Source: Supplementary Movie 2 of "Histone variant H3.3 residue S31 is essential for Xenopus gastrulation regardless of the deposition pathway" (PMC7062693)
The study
The authors inject Xenopus laevis embryos with a morpholino that blocks production of endogenous histone variant H3.3, with or without mRNAs for normal or mutated histones, and follow early development. They ask which features of H3.3 matter: how it is placed into chromatin, or what it does once there.

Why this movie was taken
It is part of a titration of the morpholino dose. Eight whole, live embryos are filmed together in two rows of four; the two embryos in each column are replicates of one condition. Columns from left to right: 4.6 ng, 9.2 ng and 18.4 ng of H3.3 morpholino, then uninjected embryos. Injections are done at the two-cell stage. No histone mRNA is listed for these embryos. Images were probably taken on the Leica MZFLIII magnifier used for embryos in this study. No fluorescent marker is described; colours are the embryos' own appearance. In this study gastrulation is judged by the blastopore and its closure. No clock, frame interval or scale bar is given.

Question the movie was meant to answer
How does development over time compare between embryos given different morpholino doses and uninjected embryos?

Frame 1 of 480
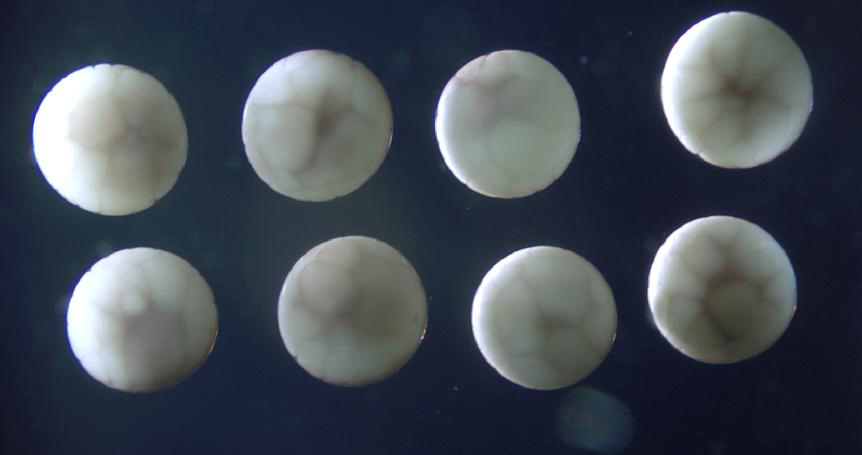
These are eight cleaving *Xenopus* embryos, and most or all appear to show their vegetal side: the facing cells are pale, large and yolk-rich, with dusky furrows between them, while the darkly pigmented animal cap is largely hidden. That is the useful side to watch, because the blastopore forms there. Normally, rapid divisions partition the egg without growth, running largely on maternal RNA and protein. Around the mid-blastula transition the cycles lengthen and zygotic transcription rises strongly. At gastrulation, bottle cells then constrict to start the blastopore, mesoderm and endoderm move inside, and ectoderm spreads over the yolk until the blastopore closes.

Every new nucleus needs histones. H3.2 is deposited mainly during DNA replication, whereas H3.3 can be deposited outside it, including at active genes. The morpholino blocks new H3.3 synthesis but not protein already stored in the egg, so a defect may emerge late. The dose series asks how much loss development tolerates.

For now, all eight embryos are round and intact, with surface blastomeres still few and large, so this is probably early to mid cleavage. The uninjected pair shows more sharply shaded radial furrows, but orientation could explain that. No dose shows a clear defect yet, and injected embryos have evidently kept dividing beyond the two-cell stage.

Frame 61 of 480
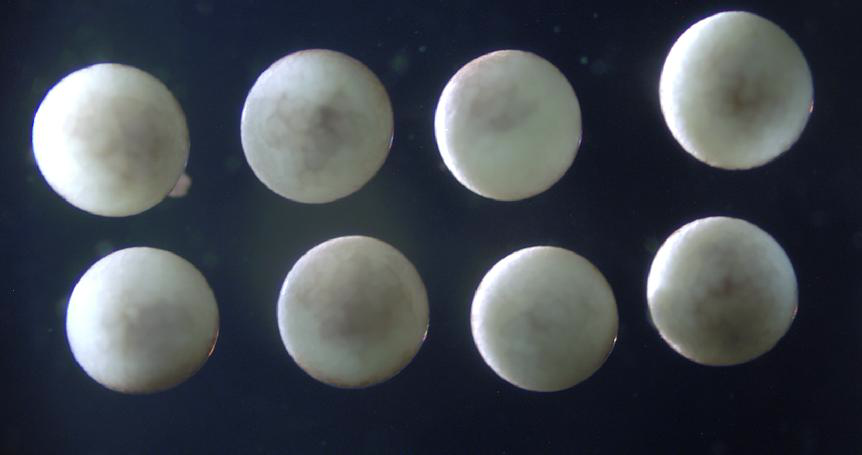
All eight embryos have gone on cleaving toward the blastula stage, splitting the same yolky mass into many smaller cells. The large vegetal blastomeres and the wide furrows between them give way gradually to a fine mosaic, and the scalloped margins smooth out as each surface cell bulges less. The uninjected pair and all three morpholino doses do this at roughly the same pace, although vegetal cells are too poorly resolved here to count divisions. So even 18.4 ng does not visibly block the cleavage cycles, which fits chromatin assembly running on stored histones, probably with replication-coupled H3.2 doing most of the work.

One 4.6 ng embryo pushes out a small pale bleb at its edge, which enlarges over the interval. This is probably cytoplasm or a few cells leaking through a weak spot, perhaps the injection wound. Its replicate and the higher doses lack it, so it is unlikely to reflect H3.3 loss.

No embryo has a blastopore yet; the dusky vegetal centres lack a defined pigmented lip.

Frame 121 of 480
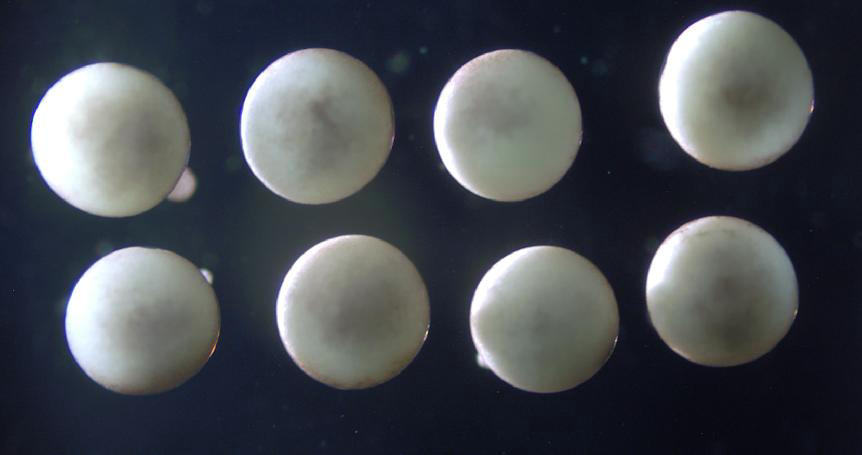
All eight embryos continue through the blastula stage, their vegetal cells becoming smaller and more tightly packed. Furrows still traceable earlier, as in the 9.2 ng pair, blur into a nearly even surface. Right at the end, one uninjected embryo is the first to begin gastrulation: a faint pigmented arc appears near its margin, probably the earliest bottle cells constricting their apices. Its replicate and the injected embryos show no arc yet, but a few frames' difference between single embryos, seen from slightly different angles, is not yet a sign of H3.3 loss. All the embryos are therefore probably past the mid-blastula transition, when zygotic genes switch on, although surface views cannot show transcription.

The first 4.6 ng embryo's bleb keeps swelling slowly, and blebs now emerge from its replicate and one 18.4 ng embryo. This corrects the earlier remark that only one embryo was affected. Three of six injected embryos have blebs and neither uninjected embryo does, but the 9.2 ng pair is spared, so they do not track dose. Probably the needle left holes in the vitelline envelope, and internal pressure, perhaps from the expanding blastocoel, squeezes material out. A morpholino effect cannot be excluded with so few embryos.

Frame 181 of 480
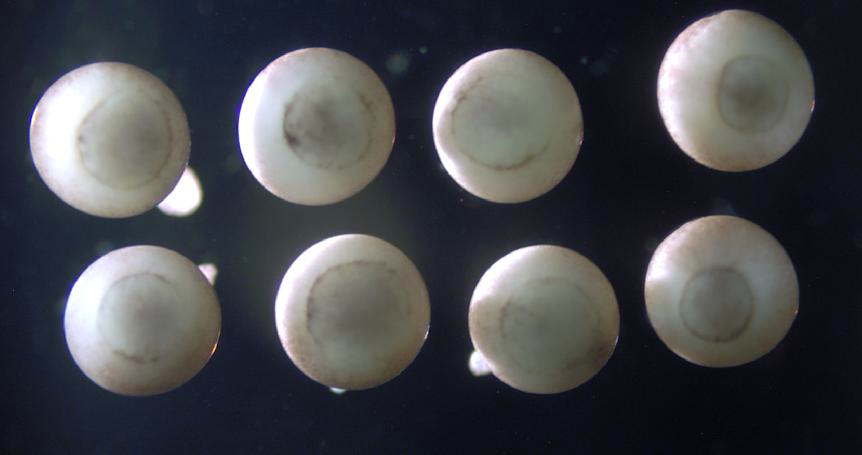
Gastrulation is now under way in all eight embryos. Bottle cells probably constrict apically and concentrate their pigment, drawing a dark arc at one margin of the yolky vegetal field, presumably dorsal. The lip then extends laterally around the yolk as marginal cells involute and ectoderm spreads. The arcs become visible in the second uninjected embryo at about frame 130 and in the injected ones between about frames 130 and 147, with the 18.4 ng pair among the last. The order could owe something to viewing angle, and every injected embryo does make a lip, so H3.3 loss does not prevent initiation.

Progress then diverges. Both uninjected embryos draw smooth, nearly complete rings inward around a yolk plug a little under half the embryo's diameter. All injected embryos still expose more, about 53 to 65%, within patchier rings. The 18.4 ng pair and one 9.2 ng embryo have the broadest rings, but the other 9.2 ng embryo is ahead of both 4.6 ng ones, so the lag is not cleanly graded. This is the first clear difference, probably reflecting a growing need for new H3.3 once zygotic genes are active. Delay or arrest cannot yet be distinguished.

A 9.2 ng embryo now blebs too, so that pair is no longer spared.

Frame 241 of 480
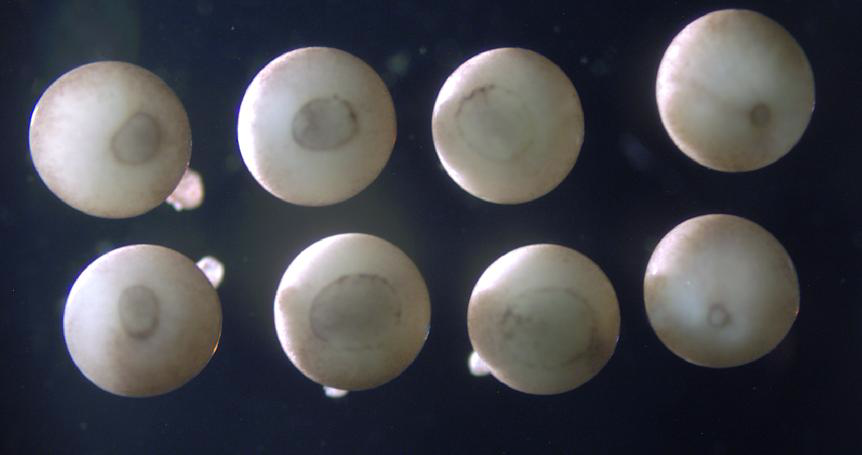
The uninjected embryos have almost finished closing their blastopores, while H3.3-depleted embryos now lag in rough order of dose. In both uninjected embryos, the lips draw in steadily until only a tiny yolk plug remains, about 15% of the embryo's diameter. The 4.6 ng pair also closes smoothly, and its plugs, at about 30%, are now smaller than the uninjected ones were at the previous note, so this is a delay rather than an arrest. The 9.2 ng replicates differ, one with a plug of about 38% and the other still broad at about 53%. The 18.4 ng embryos do narrow their patchy rings, to about 51 and 57%, so they have slowed rather than stopped and are no further behind than the broad 9.2 ng embryo.

This makes the lag clearer than the earlier "not cleanly graded", except between the two higher doses. Closure normally depends on mesoderm involution, convergence around the lip and ectodermal spreading; explanted *Xenopus* marginal zones generate the convergence force themselves [PMC5896886]. Too little H3.3 probably weakens the zygotic gene programs supporting these movements.

Leakage explains this poorly: both 4.6 ng embryos have blebs yet close best, while an unblebbed 18.4 ng embryo lags badly. General morpholino toxicity remains possible without rescue here.

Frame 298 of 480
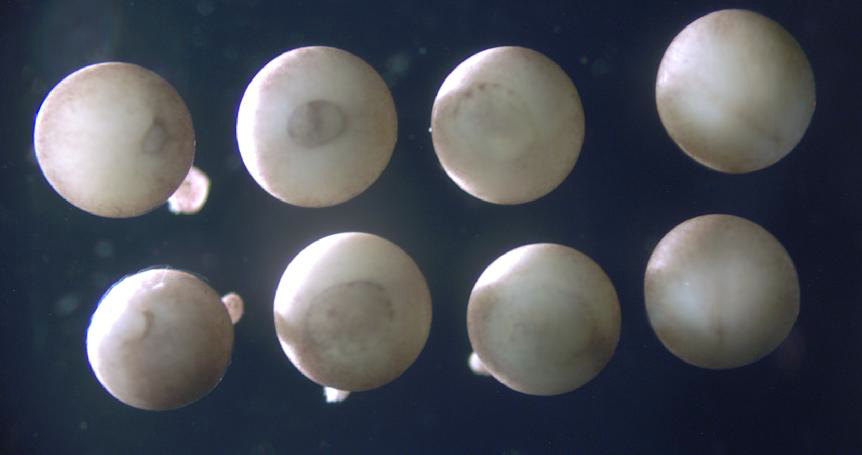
The uninjected embryos finish gastrulation while the H3.3-depleted ones fall further behind. The uninjected yolk plugs go inside and the blastopores close to a point or short slit; in one embryo a faint midline streak now runs from it, probably the start of neural plate formation. The other's closing blastopore drifts toward the margin, probably as internal rearrangement shifts its centre of gravity and rolls it.

The 4.6 ng pair keeps closing, but late. One plug narrows and moves toward the edge. Its replicate, which had been swelling slowly like all the other embryos, starts losing volume at about frame 277 with its plug still open. Its diameter falls by roughly 8%, it shifts sideways, and wispy material appears along its rim. Only during this collapse does its plug buckle into a curved slit, so part of that apparent closure is probably passive. A torn envelope or leaking internal fluid would explain it; its last shape is a poor readout of H3.3.

One 9.2 ng embryo narrows slowly and the other stays broad. Both 18.4 ng embryos barely advance, and their pigmented lips fade and fragment. Bottle cells are probably losing constriction or dispersing without productive involution, so at this dose the delay now looks more like arrest.

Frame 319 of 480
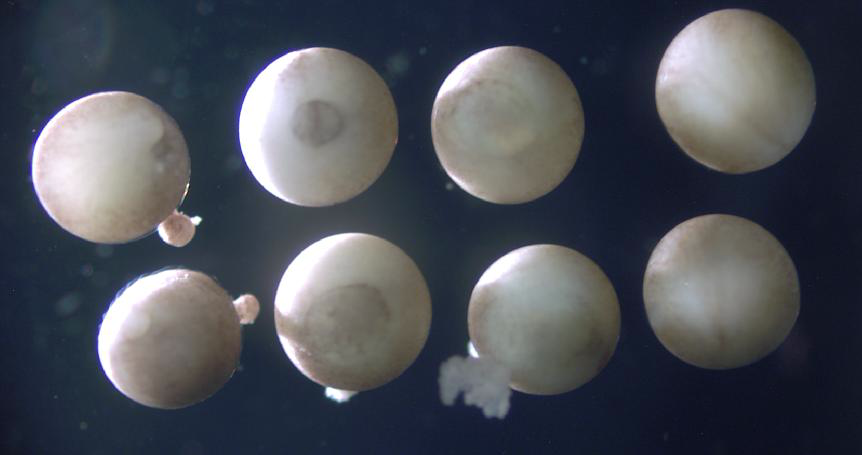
The uninjected embryos appear to be moving into neurulation while the H3.3-depleted embryos are still closing or stalled. Both uninjected embryos now show a faint midline line, probably an early neural groove along the axis built by involuted mesoderm, though the surface contrast is weak.

The 4.6 ng embryo with the marginal plug keeps narrowing it to an irregular remnant. Toward the end it also slides and shrinks slightly, opening a bright gap at its rim as its bleb rounds up. Like its replicate earlier, it is probably separating from its envelope or losing fluid. The replicate's slit fades, through closure or rolling.

One 9.2 ng plug shrinks slightly; the other stays broad. The 18.4 ng pair makes no visible progress, supporting arrest. One of them sheds a rapidly spreading pale cloud from its bleb, most likely dissociating or lysed cells. Its body keeps its size, and its unblebbed replicate is equally stalled, so this rupture does not explain the arrest.

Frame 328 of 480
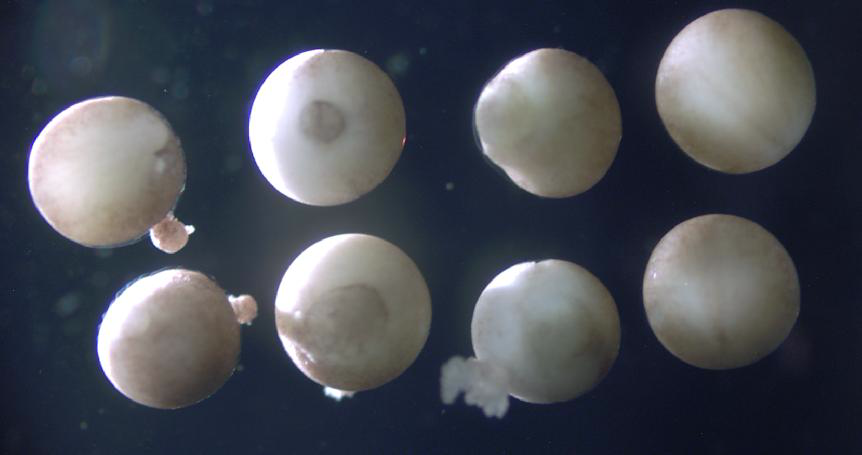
The unblebbed 18.4 ng embryo now shows its gastrulation failure in profile. It rolls quickly and then settles, carrying its open blastopore to the margin, where the yolky endoderm bulges out between indented lips instead of lying inside. The yolk has not been engulfed, which strengthens the case for arrest, although the roll itself is not closure or renewed involution. During the roll its diameter drops by about 7% and it pulls away from a thin clear layer, probably the vitelline envelope, which had been pressing the plug flat.

This is now a shared event. Five of the six injected embryos, both unblebbed ones included, have lost about 3 to 9% of their diameter, while both uninjected embryos keep enlarging slowly. The loss is not graded by dose: a 4.6 ng embryo went first and furthest. Normal *Xenopus* embryos hold archenteron fluid behind a closed blastopore until late neurula [PMC10182286], so an open blastopore, or a wound, may be letting internal fluid out; a failing epithelium is another possibility. The blebbed 18.4 ng embryo also gains a small surface notch. These changes came after its stall, so they do not explain it.

As the less affected 9.2 ng embryo shrinks, its oval plug becomes rounder and narrower within a few frames, which is probably relaxation of the surface more than new involution. The other 9.2 ng plug stays open, and the uninjected embryos remain smooth with faint midlines.

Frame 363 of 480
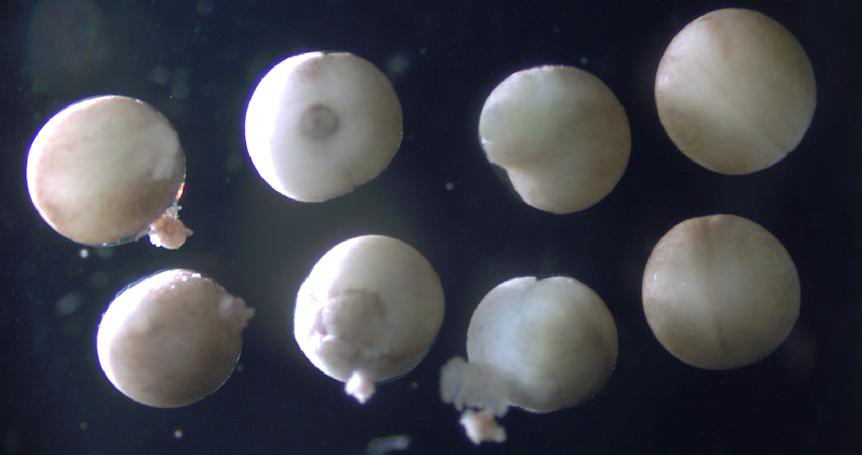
The uninjected embryos keep building the neural axis: in one, the midline darkens and lengthens into a clear groove, and the other keeps a fainter oblique line. This supports the earlier reading of neurulation, probably with midline cells constricting and concentrating their pigment.

The H3.3-depleted embryos show no comparable groove from this view. The less affected 9.2 ng embryo's plug rounds into a small dark disc, about 23% of its diameter. Most of that change comes early, while the body is still shrinking, and then nearly stops, so the movie does not show that active closure has resumed. Its replicate now becomes the sixth and last injected embryo to lose volume: within about ten frames it shifts and its diameter falls by about 5%. Its pigmented lip crumples around the still-exposed yolk, and its bleb then pushes out further. The apparent narrowing of that plug could be tilt or shrinkage rather than involution.

The 18.4 ng pair stays ungastrulated. One keeps its yolk bulging beside a now deeper indentation, while the other's notch widens and it sheds a second clump, probably cells. Tissue integrity is worsening after the stall, but every injected embryo, at every dose, has now shrunk and neither uninjected one has, so injection damage may contribute as well as H3.3 loss.

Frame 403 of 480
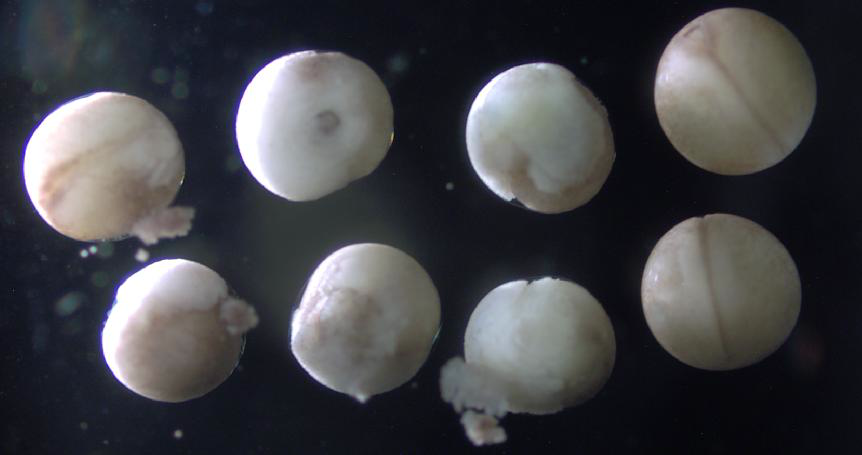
The uninjected embryos advance through neurulation: both midline grooves sharpen steadily, and one now ends in a curved fold that may mark the anterior neural plate. In *Xenopus*, convergent extension first narrows and lengthens the posterior plate, and apical constriction bends the plate later [PMC9340557]. A straight, lengthening midline fits the first of these, and the pigment gathering in it suggests that midline cells are also constricting, though cell shapes are not resolved here.

In one 4.6 ng embryo a faint oblique streak emerges late, probably a delayed neural groove, though a surface crease is possible. If so, the lowest dose slows development without abolishing axis formation. Its replicate turns, exposing paler surface, but shows no clear groove.

The less affected 9.2 ng embryo's plug shrinks a little more, to a small dark ring about a fifth of its diameter. Its body has stopped shrinking, so this small step could be slow closure. Its replicate's lip crumples further into a rough patch, without clear involution.

The unblebbed 18.4 ng embryo gradually rolls back, revealing a broad yolk field still uncovered and bordered by a folded, pigmented lip. This confirms that its earlier disappearance from view was not closure. Its replicate barely changes.

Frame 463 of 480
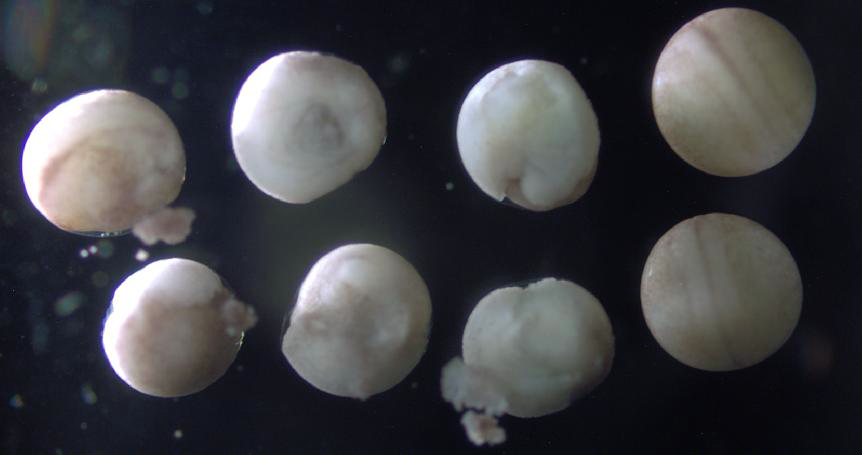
The uninjected embryos appear to move from a neural groove toward folding of the plate. In one, the sharp midline loses about half its contrast and is flanked by parallel lines, one of which draws closer to it; in the other, the midline stays strong and the flanking lines sharpen without coming nearer. These lines are probably the borders of the plate or its rising folds, so any convergence is only beginning to show, and on one side of one embryo. Whether folds have met cannot be seen here.

In the 4.6 ng embryo with the late streak, that line bends into an arc around a rounded patch. This weakens the earlier neural-groove reading; the edge of a misshapen neural plate, a displaced fold or a surface crease are all plausible. Its replicate barely changes.

The less affected 9.2 ng embryo stops closing: its small dark ring blurs and broadens into a diffuse patch, so the earlier slow narrowing did not continue. Its lips have probably lost tension or cohesion. Its replicate's rough patch smooths unevenly as the body pulls away from its envelope on one side.

The unblebbed 18.4 ng embryo keeps turning and shrinks slightly, its yolk still exposed beside a cleft. Its replicate's notch deepens into lobes. Both suggest that ungastrulated tissue is deforming passively rather than recovering.

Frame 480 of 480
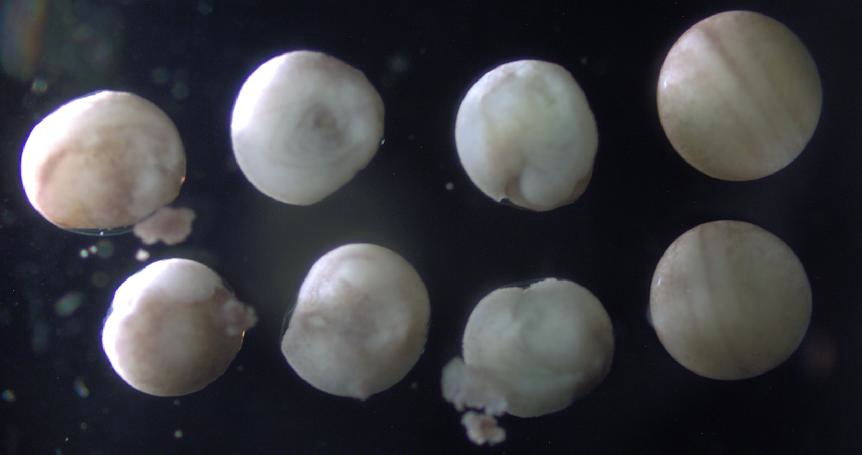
The uninjected embryos are still neurulating as the movie ends. Each keeps a midline with flanking lines, and neither the spacing nor the sharpness of these lines changes clearly in this short interval; they drift together in one embryo, which is probably turning slightly. No fold fusion is visible. The injected embryos barely change: the 4.6 ng pair gains no convincing neural axis, the 9.2 ng pair keeps its blurred or rough patches, and the 18.4 ng pair keeps its clefts and uncovered yolk.

None recovers. At the higher doses closure itself failed, which is more than delay. At 4.6 ng, closure was late but largely achieved; the missing axis is harder to read, because both of those embryos lost volume before neurulation, and that alone could spoil it. Cleavage looked normal throughout, consistent with stored histones carrying early divisions and new H3.3 becoming limiting once zygotic programs drive morphogenesis. With two embryos per dose, volume loss in every injected embryo and no rescue here, this movie alone cannot exclude morpholino toxicity or injection damage.

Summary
*Xenopus* embryos partition a yolky egg by rapid cleavage, largely using maternal stores, then activate zygotic genes and reshape themselves. All eight embryos cleaved at similar rates (frames 1–121), so the morpholino did not visibly slow early divisions; stored histones and H3.2 probably suffice. Blastopore lips appeared at about frames 117–130 in uninjected and 130–147 in injected embryos. By frame 181 uninjected embryos had the smallest yolk plugs. They closed around frames 241–298, showed midlines by 319–363, and kept a midline with flanking lines, probably the neural plate borders or folds, to frame 480.

The 4.6 ng pair closed late and largely, without a convincing axis. At 9.2 ng, one embryo's plug narrowed to about a fifth of its diameter by frame 403, partly as its body shrank, then its ring blurred; the other stayed broad. The 18.4 ng pair stalled with yolk exposed. Between about frames 277 and 340 every injected embryo lost volume; neither uninjected one did. New H3.3 probably becomes limiting as zygotic programs drive morphogenesis.

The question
The movie answers this partly. Cleavage looks alike at all doses, and every embryo makes a blastopore. Closure then slows in rough order of dose. At frame 241, plugs span about 15% of the embryo's diameter in uninjected embryos, 30% at 4.6 ng, 38 and 53% at 9.2 ng, and 51 and 57% at 18.4 ng. Only uninjected embryos form clear axial lines (frames 363–480).

The contrast with uninjected embryos is clear; the ranking of the two higher doses is not, with two embryos each. Volume loss in all injected embryos and blebs in four confound the later stages, including the missing axis at 4.6 ng. This movie has no control morpholino or rescue. In the study's other movie, a 4.6 ng embryo fails to close, and one also given normal H3.3 mRNA closes. That supports specificity for closure and shows that the outcome at 4.6 ng varies.

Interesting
First, the 18.4 ng embryos make pigmented lips that later fade and fragment (frames 181–319). Starting a blastopore may need less new H3.3 than sustaining involution and convergence. I am moderately confident. Staining for Brachyury and apical actomyosin, plus marginal explants tested for convergence, would separate failed fate from failed movement.

Second, one 9.2 ng embryo's blastopore narrows, then blurs and broadens (frames 363–480). The 4.6 ng embryo in the other movie also reopens, with yolk cells rounding up. Closure may need continued lip tension or adhesion. Confidence is low to moderate, because tilt or shrinkage could mimic this here. Side-view imaging with membrane and myosin reporters would test it.

Third, all six injected embryos shrink by about 3–9% in diameter (frames 277–340), blebbed or not and without dose order, while uninjected ones keep enlarging. Leakage through an open blastopore, a wound or a weakened epithelium could each explain it. In the other movie the embryo given H3.3 mRNA with the morpholino also pulls in after closing, so H3.3 loss may not be the cause. Confidence in the event is high, in any cause low. Dye in the blastocoel, control-morpholino injections, and caspase and cadherin staining would help.

